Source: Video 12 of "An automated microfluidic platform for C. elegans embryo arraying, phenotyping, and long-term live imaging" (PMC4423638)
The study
The authors build a PDMS microfluidic chip on a glass coverslip in which C. elegans worms are cultured and their naturally laid embryos are carried by flow to an array of 20 micro-incubators, where they are held by passive hydrodynamic trapping for long-term imaging. External syringe pumps and valves control the flow; there are no active parts on the chip.

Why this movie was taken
It is a test of device operation, in which a single flow pulse is applied to the embryo-incubator array. One transmitted-light view, with no fluorescent marker, shows the whole array: a serpentine channel whose neighbouring branches are connected by the small incubators in a row across the middle. The dark oval objects at the incubators in the first frame are embryos. Strain, pulse strength and flow direction are not stated for this movie. The printed clock runs from 0.0 to 5.4 s over 55 frames (about 0.1 s apart). Scale bar 100 µm; incubators are 118 µm apart.

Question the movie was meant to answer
How do the embryos in the array respond to a single flow pulse, and over what time?

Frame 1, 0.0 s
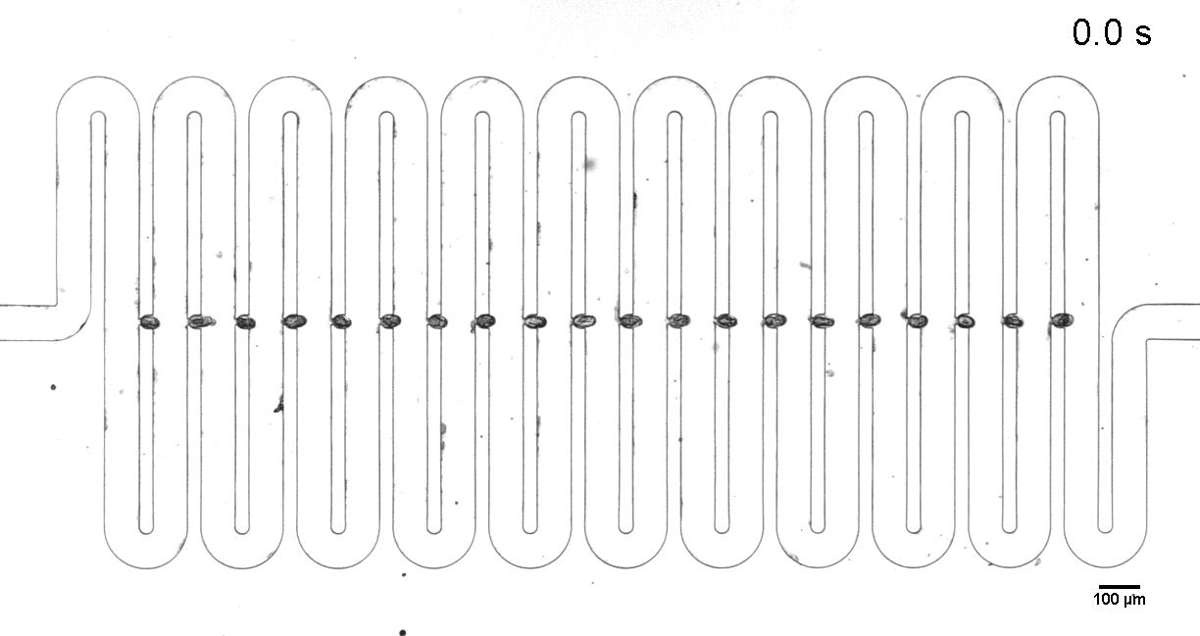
The system is a row of living C. elegans embryos, each sealed in a stiff chitin-containing eggshell that lets it develop outside the mother and tolerate handling by flow. Each embryo sits in a small incubator that forms a shortcut between neighbouring branches of the serpentine. In passive hydrodynamic trapping, an empty incubator draws part of the stream through this shortcut and carries an embryo in. The lodged embryo then largely plugs it, so flow and later embryos take the long way round to the next site. Pressure across the plug, rather than adhesion or any action by the embryo, should hold it in place.

The array is now fully loaded. Nineteen incubators hold a smooth oval of about 45–60 µm, the expected size of an egg. The second holds an oval with a ragged, tapering extension, either a damaged embryo or one carrying debris. Each body lies roughly along its incubator, with one end jutting into the branch on the same side, so that side is probably the open mouth and the other the narrow stop; in the paper's trapping movies embryos enter from this mouth side. Internal texture differs among embryos, perhaps reflecting different stages, but cells cannot be resolved here.

The pulse will test whether this hold survives. Flow pushing toward the stop should seat the embryos, whereas reversed flow could expel them. Over 5.4 s development will hardly advance, so any displacement should report fluid forces.

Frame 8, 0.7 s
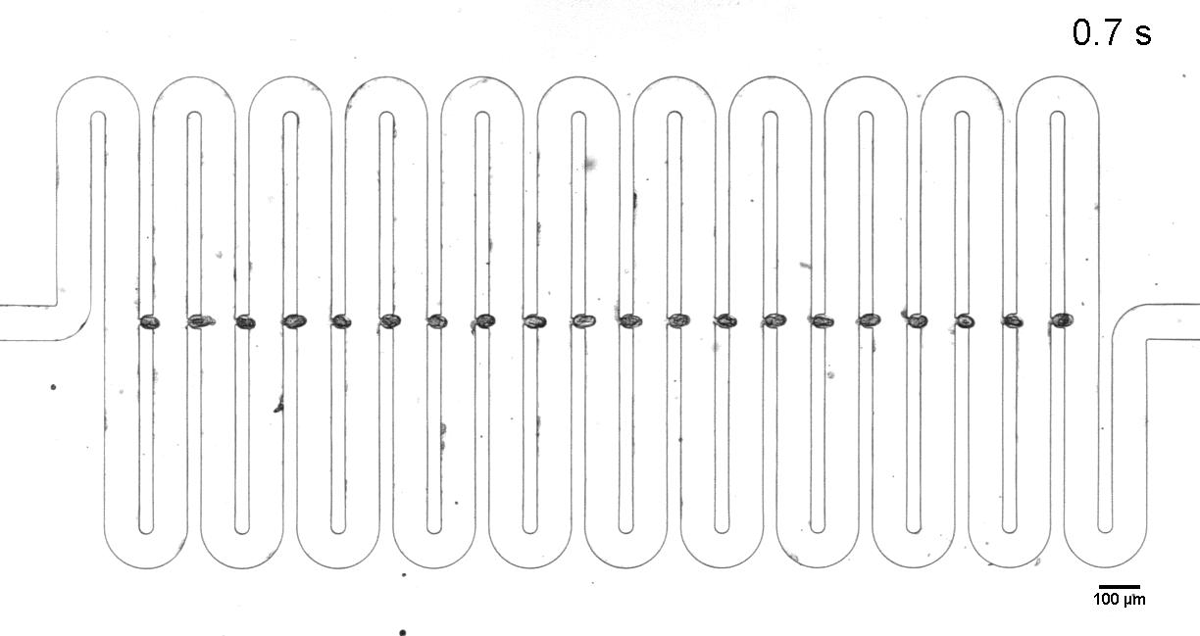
The embryos are still at rest: all 20 keep their position, tilt and shape over these 0.7 s, with no shift larger than about half a micrometre. The channel branches keep their width as well, so no pressure rise is visible yet. This interval is therefore mainly a baseline, and does not yet show that the embryos resist flow.

The fluid may just be starting to move. A loose particle beside the fifteenth embryo is stationary through 0.5 s, then drifts about 4 µm along the channel by 0.7 s, probably the leading edge of the pulse.

Pressure was given above as the main hold, but a resting embryo may need little: with almost no drag, settling and contact between eggshell and incubator wall could be enough to keep it in place. An embryo cannot crawl, and any cell divisions or muscle twitching would happen inside the shell, below what this view resolves. A later shift shared by many embryos would thus point to the fluid as its cause.

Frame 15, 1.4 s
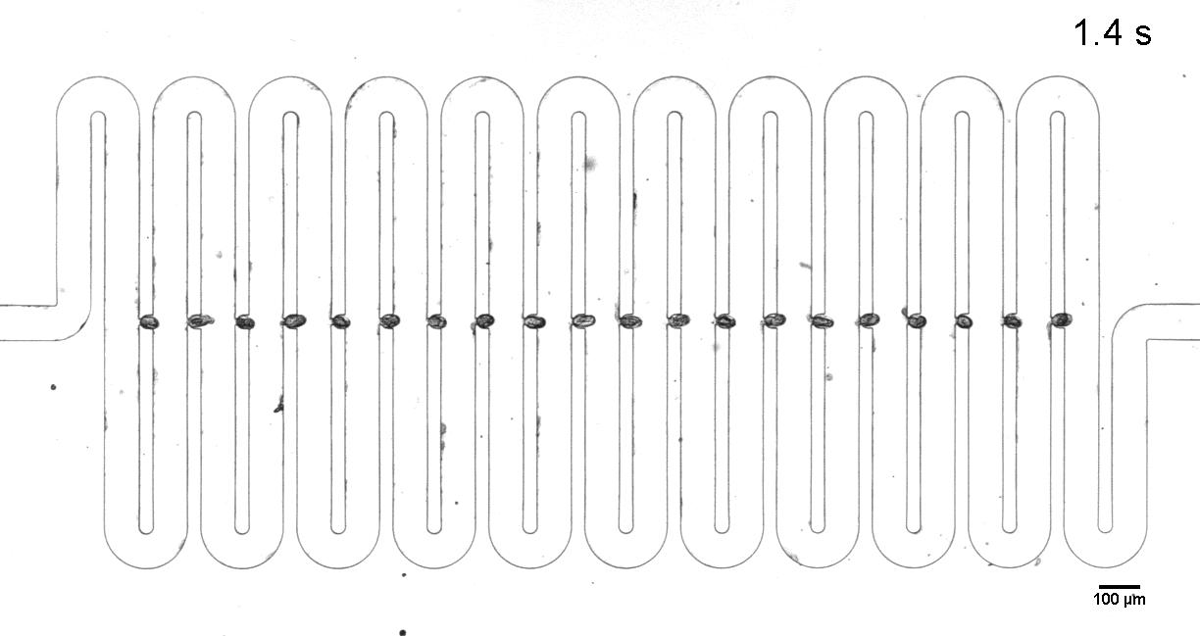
The pulse has probably begun to act on the embryos, although all 20 keep their places. Almost all of them creep toward the narrow side of their incubators from about 0.8 s, by roughly 0.5–2 µm at 1.4 s. The second, with the ragged extension, and the eighteenth move most. The shift is too small to notice from one frame to the next, but most embryos share its direction, as expected of a push from mouth to stop.

The channel agrees. The branches beyond the highest-numbered sites widen by about 0.7 µm over the same time, while those at the opposite end widen by about 0.15 µm. PDMS is elastic, so this probably reports fluid pressure rising first at the high-numbered end, which would be upstream. The loose particle beside the fifteenth embryo has drifted about 9 µm, so flow along the plugged array is still slow.

The embryos therefore seat before they slip: rising pressure takes up slack between eggshell and incubator. Their outlines hardly change, so the load on the shell is probably still light.

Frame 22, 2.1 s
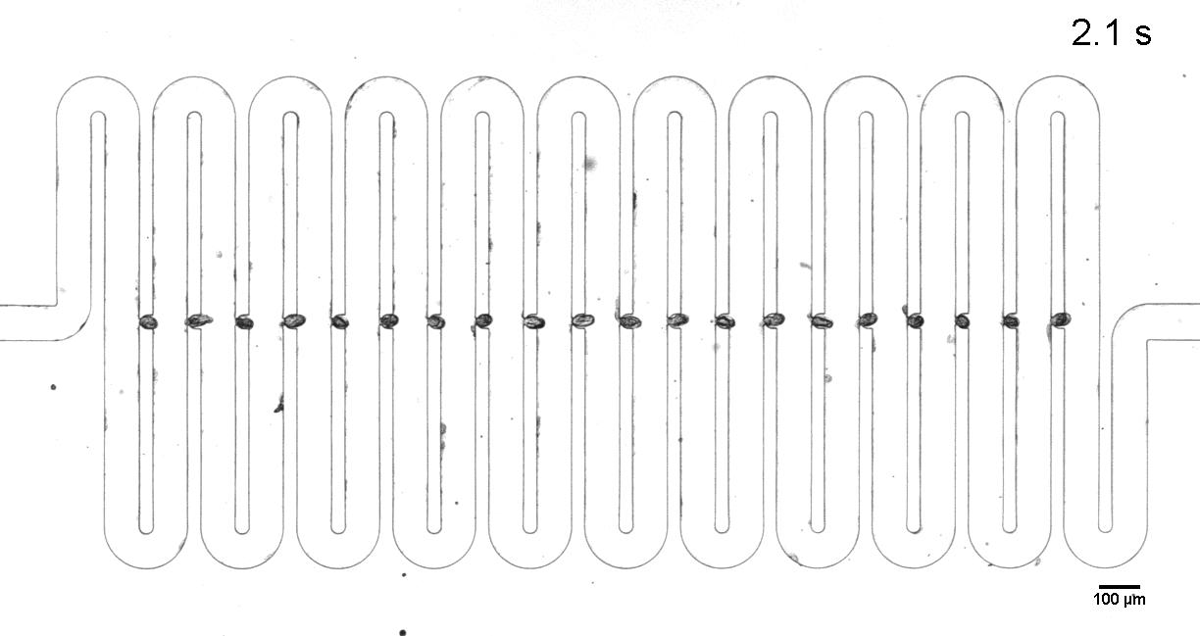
The embryos are now being pressed steadily deeper into their incubators by a rising load. Their drift, already under way, continues without a step to a total of about 0.6–6 µm at 2.1 s, always away from the branch they jut into. It is largest for the second embryo (about 6 µm) and about 3–5 µm for those at the high-numbered end, while several in the middle of the row move by 2 µm or less. All stay at their sites.

The branches near the high-numbered end are now about 1.6 µm wider than at rest, against about 0.35 µm at the other end, so pressure appears to climb gradually along a gradient. Faint debris just past the gap of the eighteenth incubator, present since the start, slides a few micrometres farther along the wall and lifts off it around 2.0 s. Liquid leaking past the embryo could do this, which fits flow from mouth to stop.

The eighteenth embryo now looks shorter and rounder, about 40 µm long instead of 45 µm. It may be deforming or starting to turn end-on. Unequal seating under one pulse suggests that embryos differ in fit, size or stiffness as well as in local pressure.

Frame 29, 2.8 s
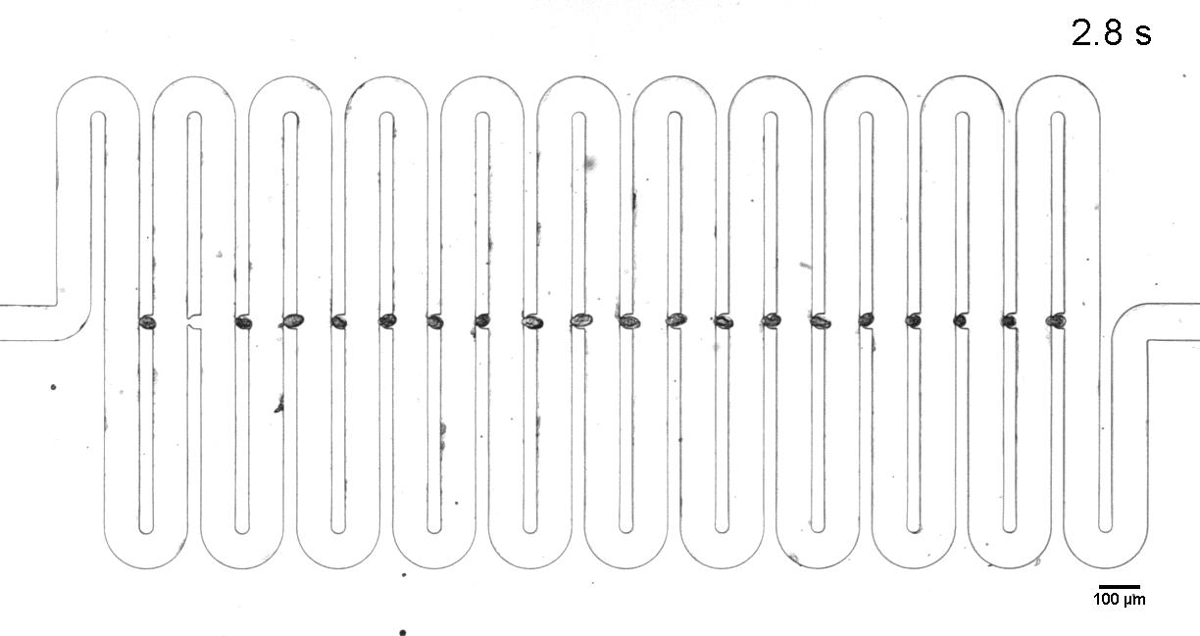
The pulse now loads the array hard enough to clear one site while the other 19 embryos hold. The second incubator loses its occupant between 2.4 and 2.5 s, after it had shifted about 9 µm, farther than any other body. Its bare outline shows a wide mouth on the side the embryos jut from and a gap of about 17 µm opposite, roughly half an embryo's width. That body was probably squeezed through the gap, though its exit is not seen. Its ragged shape may mean a damaged eggshell, soft enough to fold through.

The smooth embryos move the same way. From 2.6 s the twentieth bulges through its gap, and by 2.8 s it has one lobe beyond the stop, a waist in the gap and the rest behind, so an apparently intact embryo can enter it. The eighteenth becomes round and darker, about 31 µm across; because its contents cannot be compressed, it has probably turned partly end-on or bulged in depth.

The channel near the high-numbered end is now about 2.7 µm wider than at rest, and loose debris there washes away. Both support rising pressure from mouth to stop.

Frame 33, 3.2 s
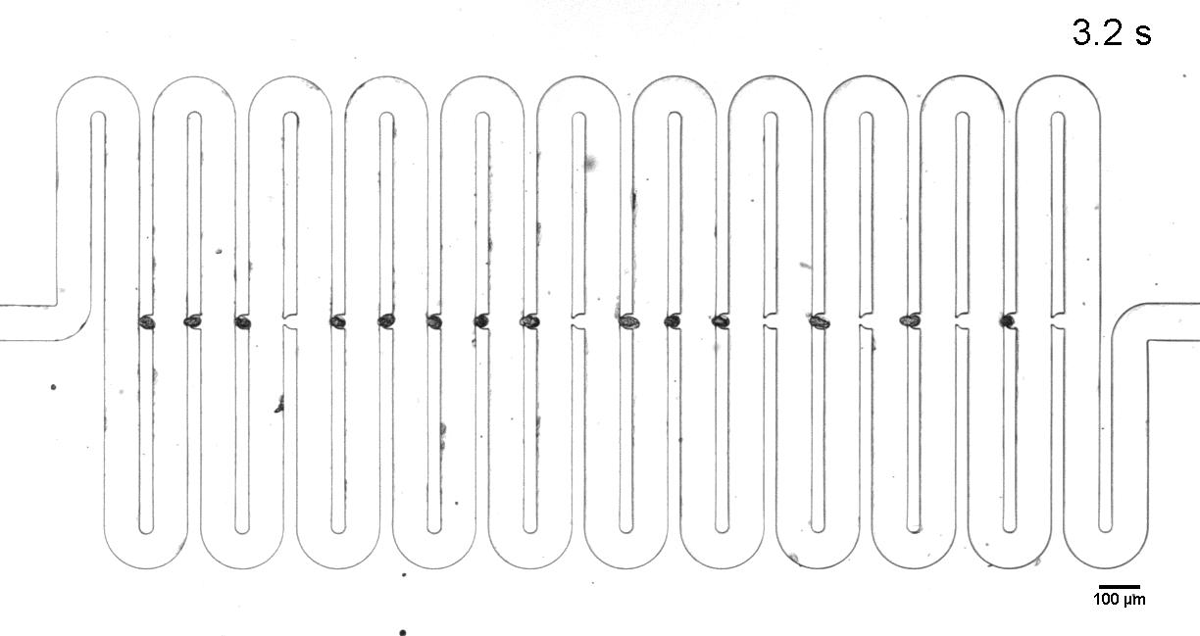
The hold now fails at many sites: apparently intact, smooth oval embryos leave their incubators through the narrow gap. Occupied sites fall from 19 to 14. The eighteenth empties first, by 2.9 s, then the twelfth, sixteenth and twentieth by 3.1 s, and the fourth, tenth and fourteenth by 3.2 s.

The twentieth embryo shows the route. It stays wedged through 3.0 s, pinched at the gap with a lobe on each side, and its front lobe grows before it is gone. At 3.2 s the body at the seventeenth site is stretched through the gap in the same way, either caught in mid-passage or a newly arrived embryo. Embryos thus advance slowly into the gap, then slip out within about 0.1 s once the load passes a threshold. Others, such as the sixteenth, first become short, round and dark, as if turned end-on.

Two vacated sites refill: the second by 3.0 s and the twelfth by 3.2 s, probably with embryos released upstream, so trapping still works under flow. Every emptied site is even-numbered, which suggests that incubator geometry or local pressure, as well as the embryo, sets the threshold. In indentation tests, intact eggshells were deformed by 10–15 µm before rupture [PMC7196560], so passage need not break them, but survival cannot be judged here.

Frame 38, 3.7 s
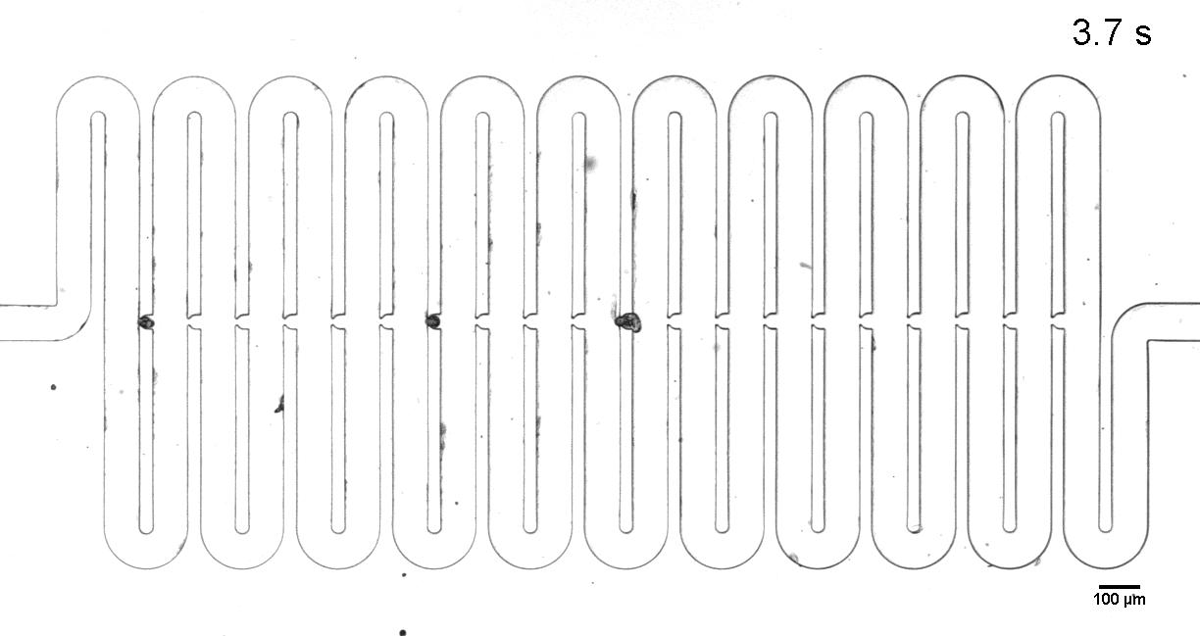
The array is now being purged: embryos keep giving way, and occupied sites fall from 14 to 3 (the first, seventh and eleventh). Clearance sweeps from the high-numbered end, leaving everything beyond the eleventh site empty by 3.4 s. Flow from mouth to gap makes that end upstream, so embryos released there can refill sites below, whereas emptied upstream sites get no replacements. Sites four and ten refill by 3.3 s and site five by 3.6 s, but each is empty again by 3.7 s. Other sites probably swap occupants between frames: the body at the second and eighth sites at 3.4 s, and at the first at 3.7 s, sits 3–6 µm nearer the mouth than before and has a different outline, against the direction of push.

The fifteenth site briefly holds an elongated mass, probably two embryos in contact, before clearing. A similar doublet forms at the eleventh by 3.4 s and stays put, perhaps wedged together or with the debris there. Arriving embryos may thus push a neighbour through or jam with it.

Odd-numbered sites now empty too, so the even-only pattern reflected at most which sites yield first. Both partners flex: the sixth embryo is pinched through its gap at 3.6 s, and the upstream branches are about 3.5 µm wider than at rest, so the PDMS probably eases passage too. Survival is not resolved.

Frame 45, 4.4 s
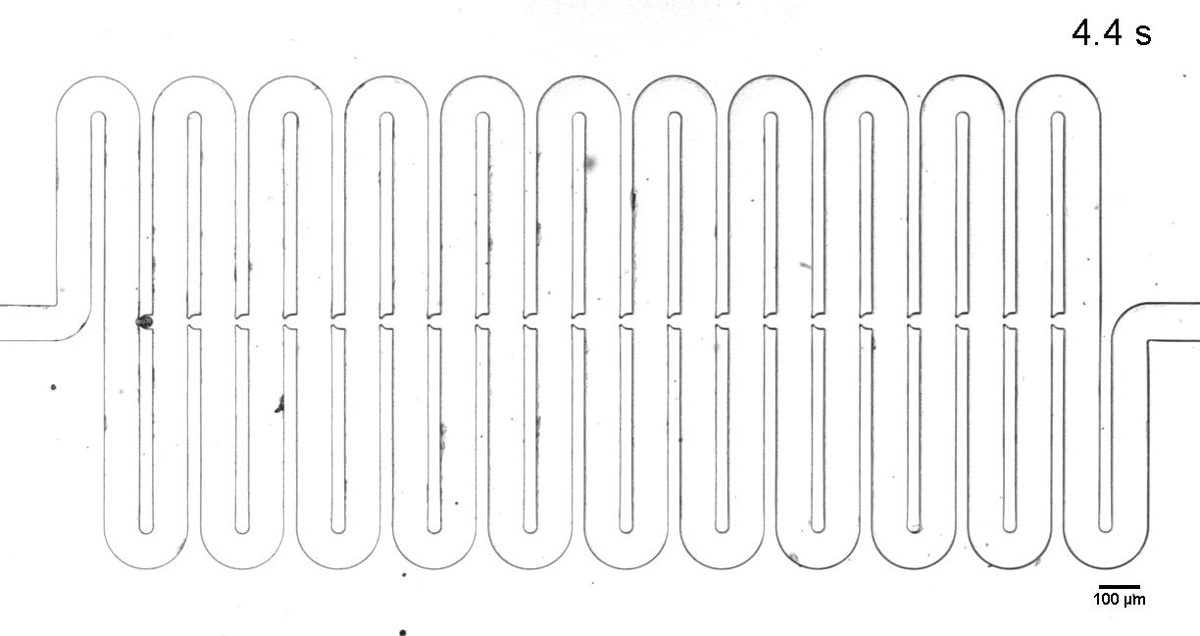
The pulse has now nearly emptied the array, and the last embryos yield one at a time. The doublet at the eleventh site is gone with its debris by 3.8 s, so if it was wedged, that held only for a few tenths of a second. The embryos at the first and seventh sites creep only about 2 µm deeper until 4.0 s; the first is then lost by 4.2 s and the seventh between 4.2 and 4.3 s. The seventh is the only original occupant that can be followed this long, as the one at the first site may be a late arrival.

As the seventh leaves, an embryo appears at the first site. With every other site empty, it is most probably the same embryo, carried downstream and recaptured, though its route is not seen. It passed five open incubators, so capture is not certain at this speed.

Losses are slower mainly because few embryos remain: the channel branches stay as wide as before, or slightly wider, so the pressure has not visibly dropped. The delayed slips probably reflect differences in embryo fit, orientation or local load. The recaptured embryo still holds at 4.4 s.

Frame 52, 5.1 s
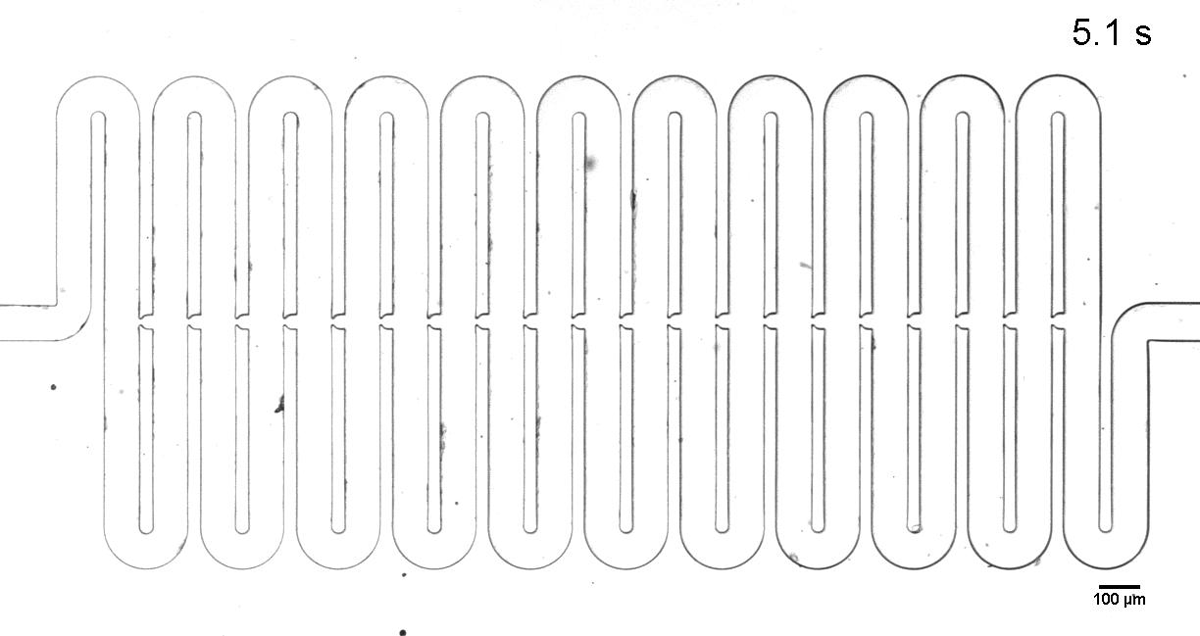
The pulse now completes the purge: the recaptured embryo at the first site holds through 4.5 s and is gone by 4.6 s, leaving all 20 incubators empty through 5.1 s. While held, it fills the incubator and bulges slightly through the narrow gap on the downstream side, with its bulk behind, and moves about 1 µm deeper in each frame. This supports squeezing through the stop rather than escape by the mouth, although the final passage itself falls between frames.

This recapture lasted only about 0.2–0.3 s, whereas the first site's previous occupant held for at least 0.4 s, from 3.7 to 4.1 s, under nearly the same channel widening. The difference is small, but embryo fit, orientation and impact on arrival could all contribute alongside incubator geometry.

No site refills because no embryos remain upstream. The load can still be judged from the channel: its upstream branches stay nearly 4 µm wider than at rest and do not narrow, so the pressure probably has not fallen and the pulse has not visibly ended. Survival of the released embryos remains unknown.

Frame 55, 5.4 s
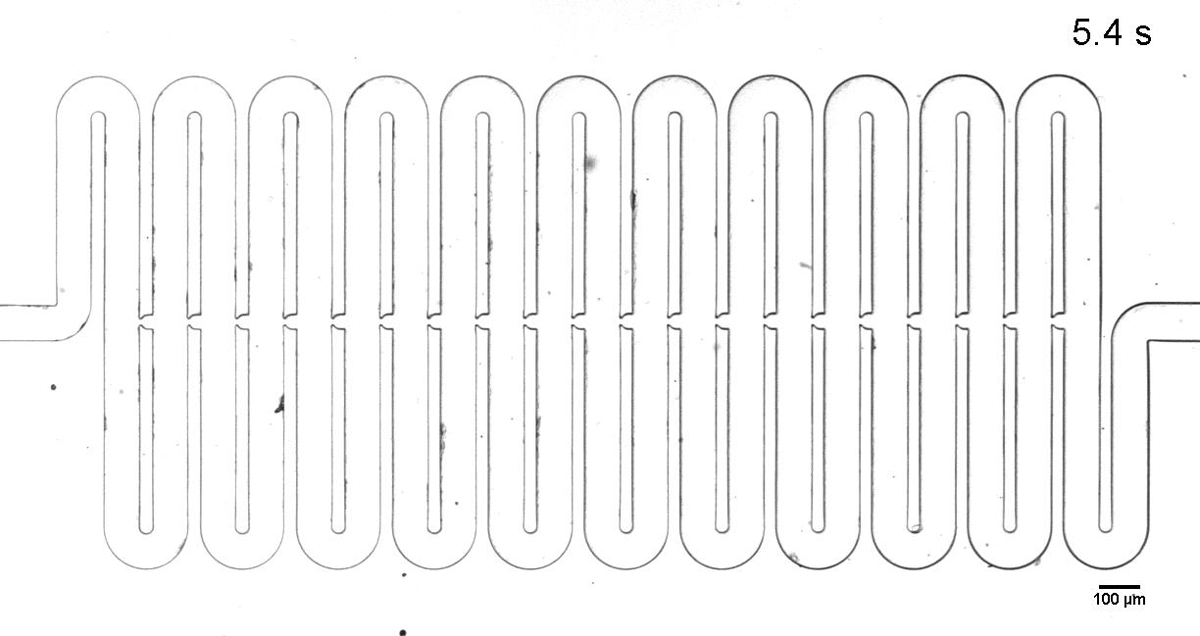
The incubators stay empty through 5.4 s, and no embryo appears in the channels. The device has not relaxed: the upstream branches are still about 4 µm wider than at rest and the downstream ones about 1.7 µm, so the array probably remains under pressure. The sites hold no visible shell fragments or spilled contents, so the released embryos probably left without gross rupture. Strong flow could have washed away such remains, however, and subtler damage would not show. Some debris persists on the channel walls although every embryo is gone, which fits embryos held by contact and pressure rather than by firm adhesion.

Across the movie, the embryos rest until about 0.8 s, seat gradually deeper, and first give way between 2.4 and 2.5 s. Most are cleared from 2.9 to 3.7 s, and the last by 4.6 s. This staggered response to a gradually rising load suggests that each embryo yields at its own threshold, with brief recaptures delaying the purge. The incubators therefore hold embryos reversibly: gentle conditions retain them, while a strong enough pulse squeezes them out through the narrow gap. Whether they go on developing remains untested here.

